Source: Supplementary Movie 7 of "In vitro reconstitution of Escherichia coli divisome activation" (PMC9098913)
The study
The authors put purified E. coli cell division proteins on glass-supported lipid bilayers and image them by TIRF microscopy. They compare wild-type FtsA, which links FtsZ filaments to the membrane, with the mutant FtsA R286W, and test how each interacts with FtsZ and with the cytoplasmic peptide of the late division protein FtsN. There are no cells in the images.

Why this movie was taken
It follows wild-type FtsA and the FtsN peptide together at different FtsA concentrations. His-tagged FtsN peptide was first attached to a bilayer with 0.25% Tris-NTA lipids and unbound peptide was washed off; FtsA and FtsZ (1.25 µM, not shown in a colour channel) were then added. Top row, green: Cy3-FtsA WT. Bottom row, magenta: Cy5-FtsN peptide (FtsNcyto-His6). Columns, left to right: 0.1, 0.2, 0.4 and 0.8 µM FtsA. The printed clock runs from 00:00 to 10:22 min; the stated acquisition is one frame per 2 s, which does not match the 191 frames in this file. Scale bars 5 µm.

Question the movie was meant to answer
How are FtsA and the FtsN peptide distributed on the membrane over time, and does this depend on FtsA concentration?

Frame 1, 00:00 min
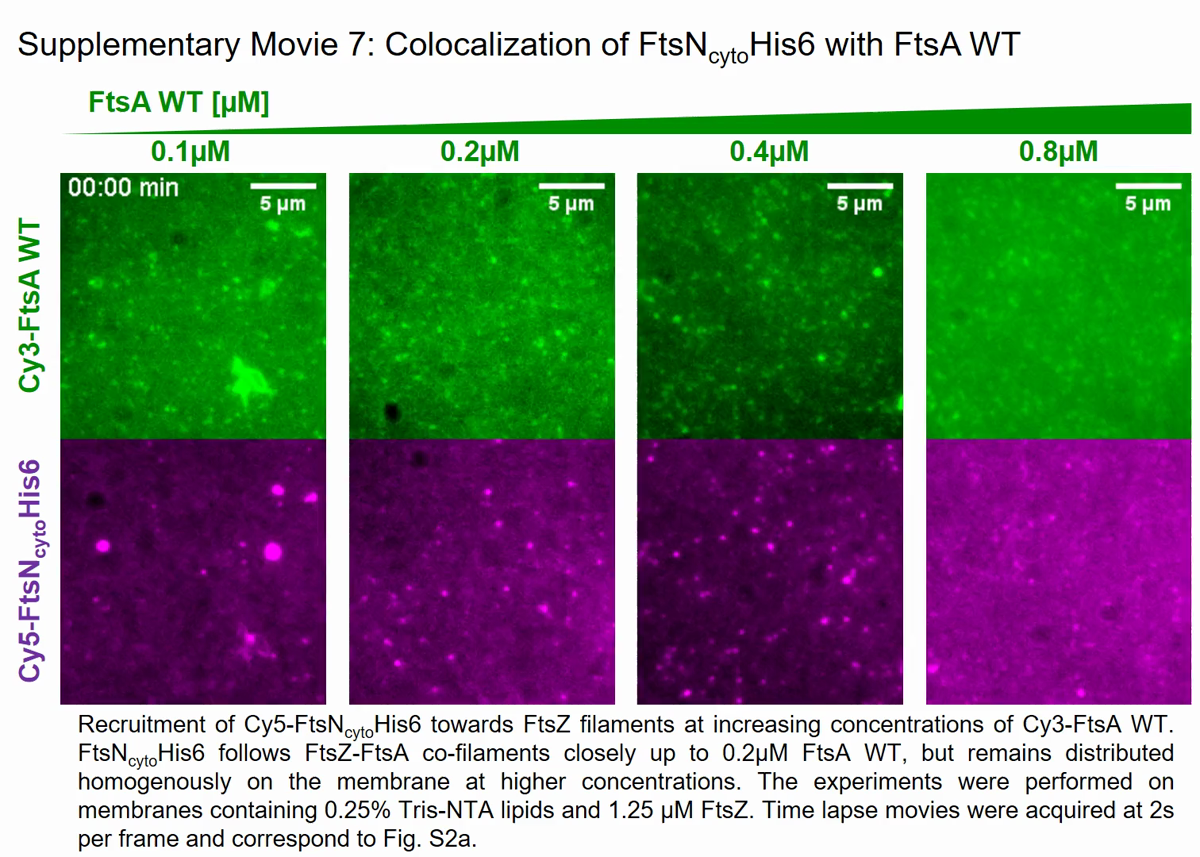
Purified proteins here rebuild the membrane-facing side of the E. coli divisome. FtsZ, a tubulin homologue, forms GTP-hydrolysing filaments that treadmill, adding subunits at one end and losing them at the other. It cannot bind lipid itself, so FtsA, an actin homologue with a membrane-binding amphipathic helix, tethers it. In cells, FtsN's cytoplasmic tail binds FtsA and is thought to help shift it toward an active state; here a His tag on Tris-NTA lipids replaces FtsN's transmembrane anchor and should leave the peptide free to diffuse in the bilayer. The experiment asks whether FtsA can gather this mobile peptide onto FtsZ filaments, and whether raising FtsA from 0.1 to 0.8 µM changes that. FtsZ is unlabelled, so any filament pattern must be read through FtsA.

At the start, no clear filament network has formed. FtsA already gives a diffuse signal with small puncta at 0.1–0.4 µM and is nearly even at 0.8 µM, probably as monomers or short assemblies. The peptide forms a diffuse layer with scattered bright spots. Allowing for a constant offset of about 0.4 µm between the two channel images, some 80–95% of these spots sit on a local FtsA maximum, against under 20% by chance, so the two proteins share sites before any network appears. Mixed aggregates or membrane defects that hold both are likelier than recruitment to filaments. The large FtsA patch at 0.1 µM also carries peptide, along a looped outline, and is probably such a deposit. Brightness cannot be compared between columns without knowing the display scaling.

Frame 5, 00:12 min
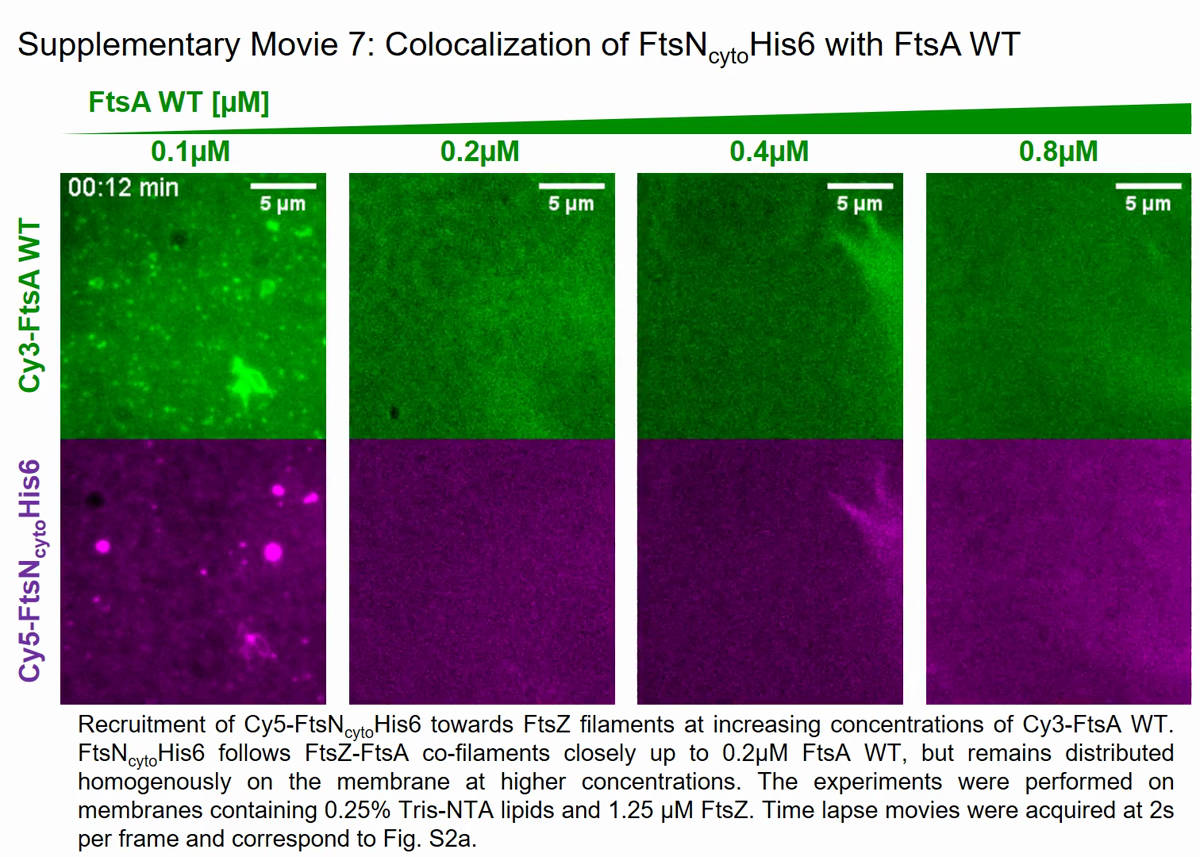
No change in the membrane system can be read at 0.2, 0.4 or 0.8 µM FtsA over these 12 s, because those fields most likely slipped out of focus, perhaps as protein was mixed in. FtsA puncta and peptide spots both fade into a grainy haze, within about 6–8 s at 0.2 and 0.4 µM and only after 8 s at 0.8 µM. FtsA binds lipid reversibly and might detach, but the His-tagged peptide has its own lipid anchor, so simultaneous loss of both would need two separate release processes.

At 0.4 µM, a fan-shaped signal several micrometres wide appears at nearly the same place and shape in both channels. It is probably scattered or out-of-plane light, or a large object, rather than FtsZ–FtsA filaments recruiting peptide.

At 0.1 µM, still in focus, FtsA and peptide keep their puncta and large patches in place. These persistent deposits fit aggregates, and no filament network has yet assembled there.

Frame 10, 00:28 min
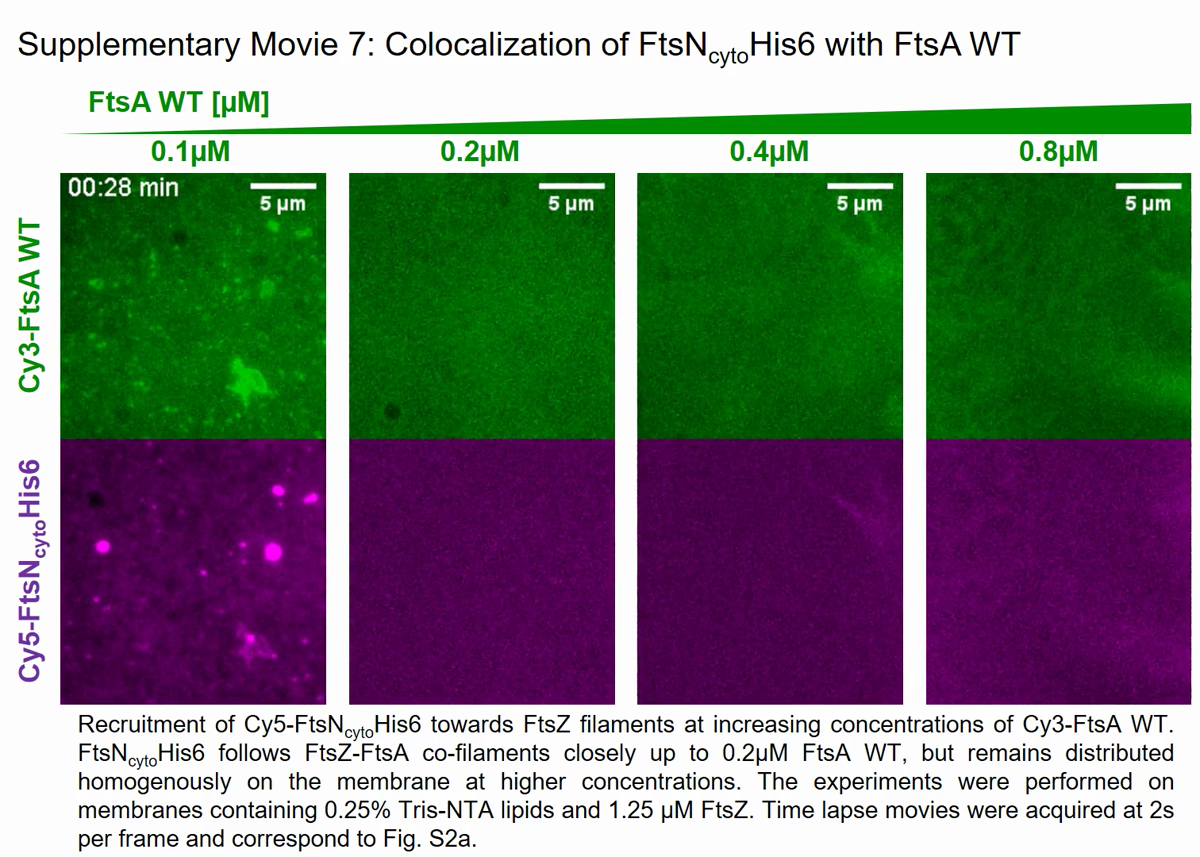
At 0.1 µM, the only field clearly in focus, FtsA signal falls by about a fifth in one step between 00:26 and 00:28, but the membrane is probably not losing protein. The diffuse layer and the large stuck patch dim in the same proportion, whereas release would be expected to empty a freely exchanging pool faster than a fixed deposit. The peptide's spots stay sharp and as bright as before, so the most likely cause is a change in Cy3 illumination or the start of mixing during the FtsA exposure. Small FtsA puncta dim slightly more, so some rearrangement as FtsZ arrives remains possible. No filament network is visible, and the peptide has not reorganised.

At 0.2–0.8 µM, FtsA and peptide distributions on the membrane still cannot be read. The fan at 0.4 µM fades in both channels together after about 22 s, which favours out-of-plane light or a passing object over co-recruitment. The broad bands and ripples at 0.8 µM look like optical fringes, not FtsZ–FtsA bundles.

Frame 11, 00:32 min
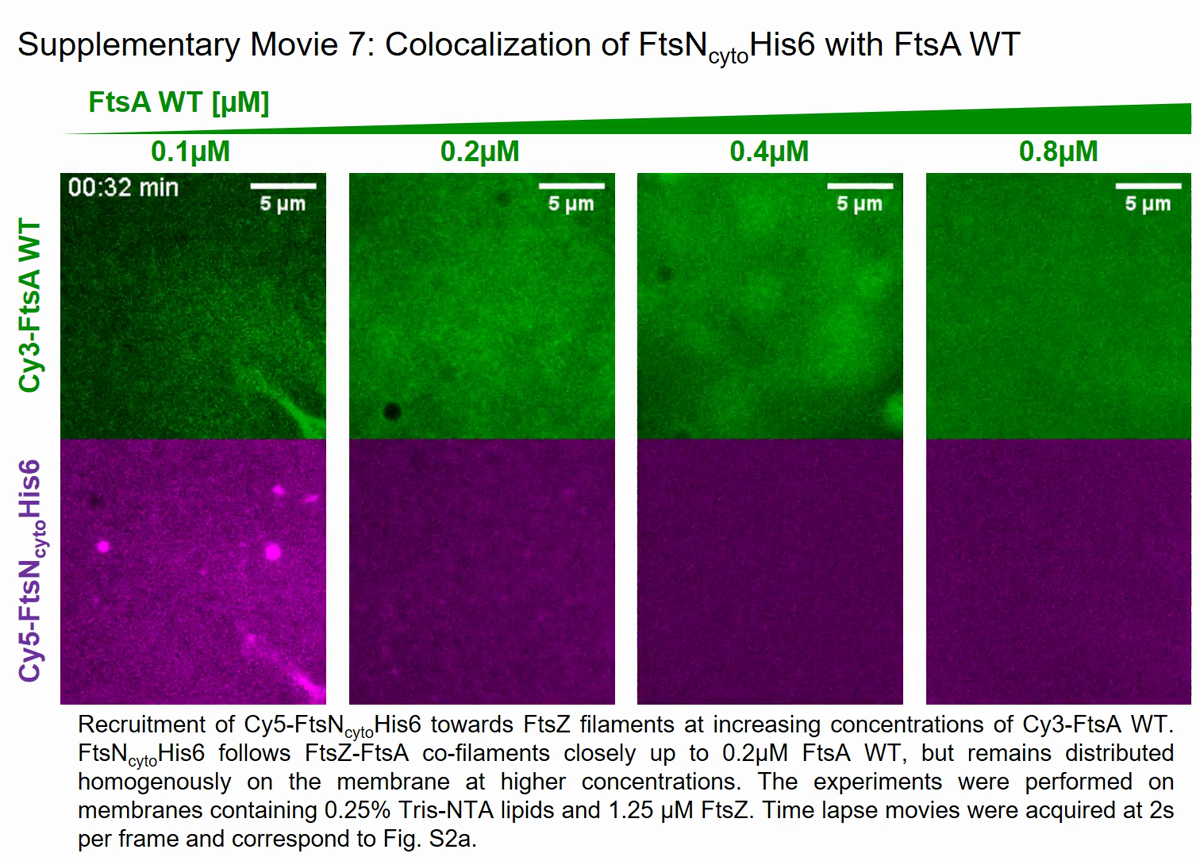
At 0.1 µM, the membrane layer is probably being disturbed, most likely by protein mixing or a focus shift like the one that hit the other fields earlier. FtsA loses its puncta and large patch within about 4 s, leaving a dim, grainy haze. The peptide's small spots fade while its background brightens, yet its largest deposits stay in place. A streak appears at the same position in both channels, much like the earlier fan at 0.4 µM, so it is poor evidence for FtsA recruiting peptide. Two proteins with separate lipid anchors losing their fine structure together also speaks against specific release of FtsA.

At 0.2 µM, FtsA brightens and a little texture returns, so focus is probably recovering, perhaps with FtsA accumulating on the bilayer. At 0.4 µM, FtsA forms broad, blurred patches that the peptide does not share. At 0.8 µM, FtsA becomes nearly even as the fringes vanish. No field shows a filament network yet, so peptide recruitment cannot be judged.

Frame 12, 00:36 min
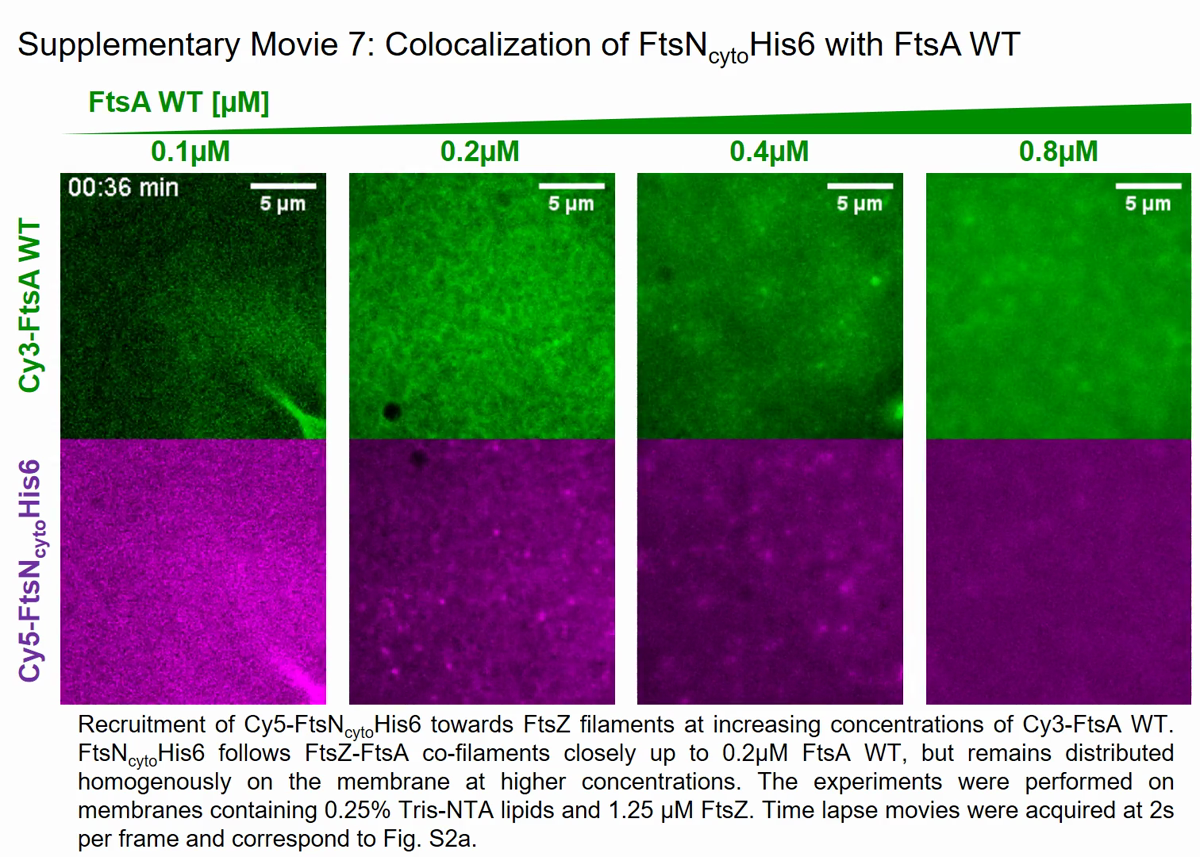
At 0.2 µM, FtsA now forms a fine, uneven mesh across the bilayer, the first pattern in this movie that fits short FtsZ–FtsA co-filaments. It resolves within about 4 s, but focus is returning too, so the filaments may have assembled while the field was blurred. FtsZ probably concentrates FtsA here by binding many membrane-anchored copies along each filament. To the eye the peptide still shows mainly isolated spots over a diffuse layer, but with the channels aligned its faint texture already follows the mesh (correlation about 0.5, against none when the two are compared at different times). This is the first sign that filament-held FtsA is retaining diffusing peptide. The round dark spots stay fixed while the bilayer shifts, so they lie in the optics and are not holes in the membrane.

At 0.4 µM, FtsA puncta and peptide spots sharpen without a shared mesh. At 0.8 µM, FtsA becomes softly mottled while the peptide stays even, although blur could hide structure.

At 0.1 µM, the peptide's remaining large deposits vanish into a brighter haze, most consistent with further defocus rather than peptide release. The shared streak persists.

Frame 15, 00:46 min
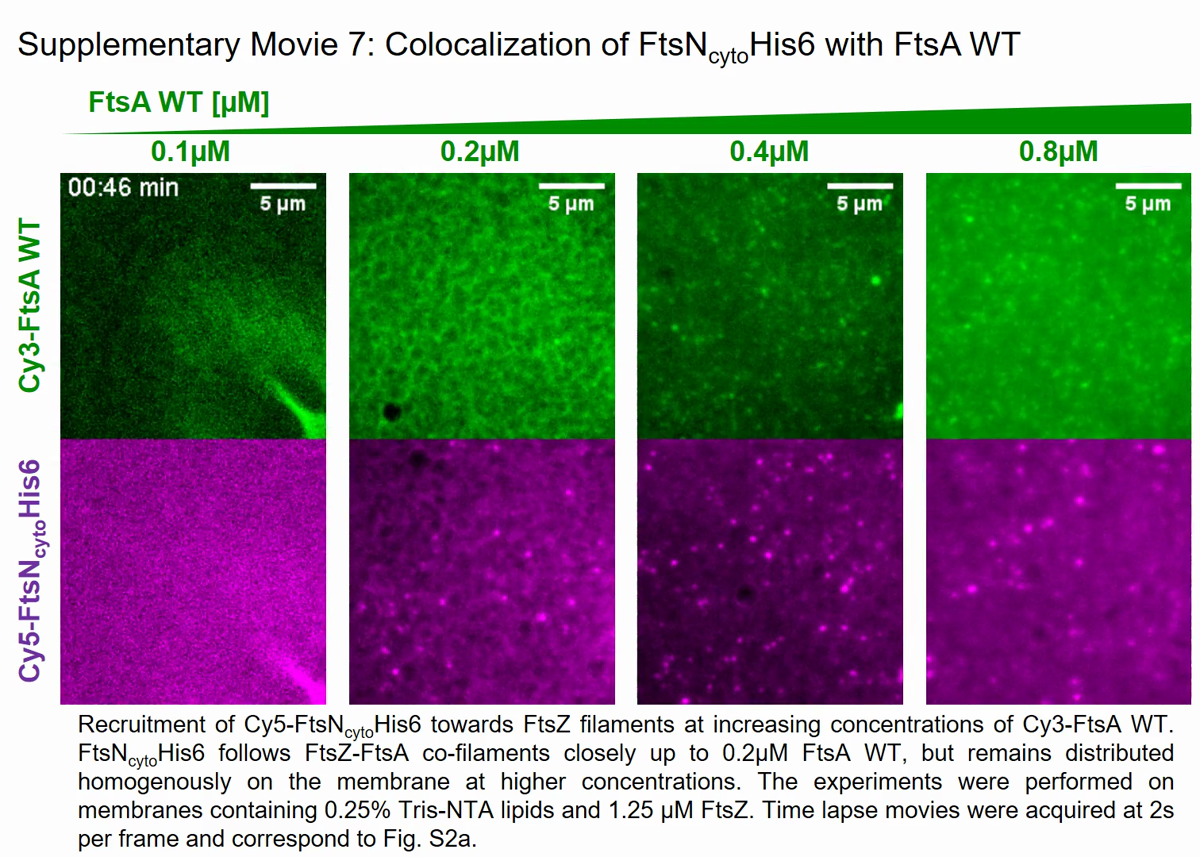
At 0.2 µM, FtsZ–FtsA co-filaments appear to be organising into a more connected network: over 10 s the fine FtsA mesh becomes a clearer lattice of curved strands around dim gaps. Filament growth and lateral association probably drive this, with some help from improving focus. The peptide layer between its bright spots now carries the same texture. Aligned with FtsA it matches strand for strand better than at 00:36 (correlation about 0.66, against near zero at mismatched times), so diffusing peptide is probably being held by filament-bound FtsA.

At 0.4 and 0.8 µM, FtsA shows small puncta over a diffuse layer, without a comparable network. These puncta keep the arrangement they had at 00:00, shifted by about half a micrometre with the bilayer, so they were there before the disturbance and are not newly assembled filaments. Most of the peptide's bright spots, about 75–90%, sit on an FtsA punctum, which again fits mixed deposits. The evenness of peptide at 0.8 µM at 00:36 was at least partly blur.

At 0.1 µM, the membrane remains unreadable.

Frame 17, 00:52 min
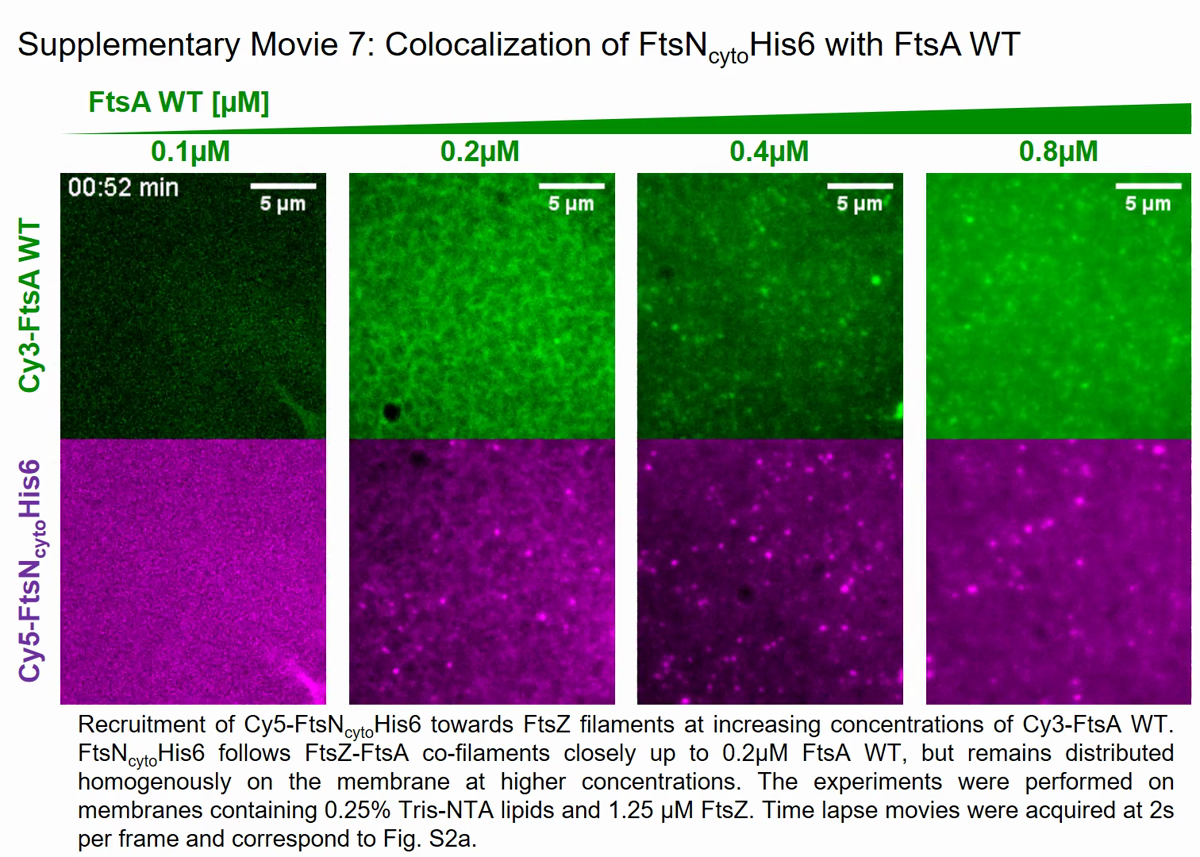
At 0.2 µM, the FtsZ–FtsA network is turning over, though only in part. Over 6 s the FtsA lattice stays clearly recognisable (correlation 0.84) while some strands and gaps rearrange; the peptide's bright spots stay put, so drift cannot explain it. In other reconstitutions FtsZ rings treadmill at about 34 nm per second (PMC5979038), fast enough to shift strands by a few tenths of a micrometre in this time. No individual strand was followed here, so direction and speed remain unknown.

The peptide's thread-like texture between its spots changes with the lattice and matches it as well as before. That strengthens the idea that it binds reversibly to filament-held FtsA.

At 0.4 and 0.8 µM, FtsA remains punctate over a diffuse layer and the peptide spots remain in place, with only slight sharpening at 0.8 µM and no network.

At 0.1 µM, the FtsA haze and streak fade sharply, mostly after 48 s, while the peptide streak only shrinks. The membrane is still out of view, so this is not evidence of FtsA release.

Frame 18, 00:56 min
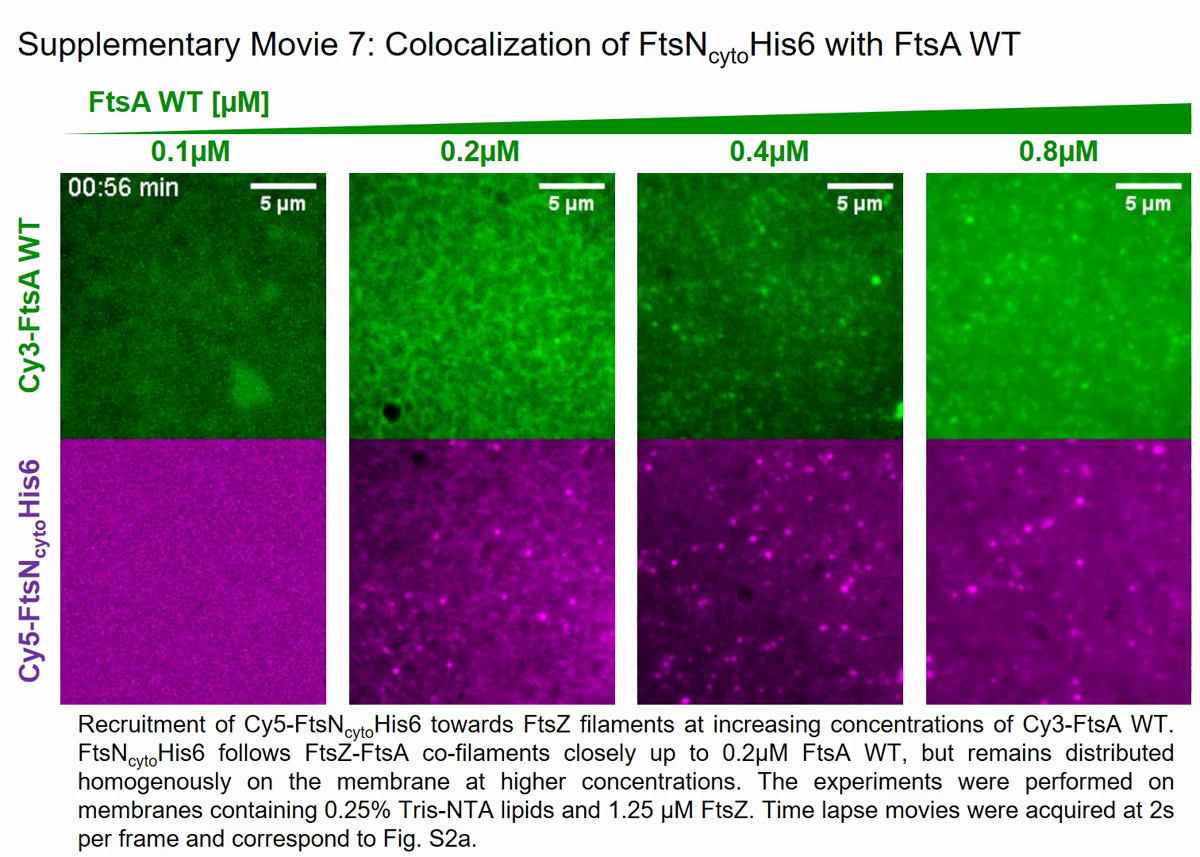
At 0.2 µM, the FtsZ–FtsA co-filaments change only slightly within an established network. Over 4 s, FtsA keeps curved strands and small loops about 1 µm across (correlation 0.93 with 52 s), while the peptide's bright spots stay fixed. FtsZ filaments are intrinsically curved, and in other reconstitutions treadmilling filaments on FtsA form swirls and rings, so these loops may be early versions. Circulation cannot be shown over so short a time. The peptide's fine texture keeps following the FtsA strands, consistent with transient binding to filament-held FtsA.

At 0.1 µM, FtsA regains a diffuse signal with soft patches, including one large one, as the shared streak disappears. Focus is probably returning, with this patch the earlier deposit, so new FtsA binding cannot be inferred. The peptide remains a featureless haze there, so recruitment cannot be judged.

At 0.4 and 0.8 µM, FtsA puncta and peptide spots barely change, with no comparable network.

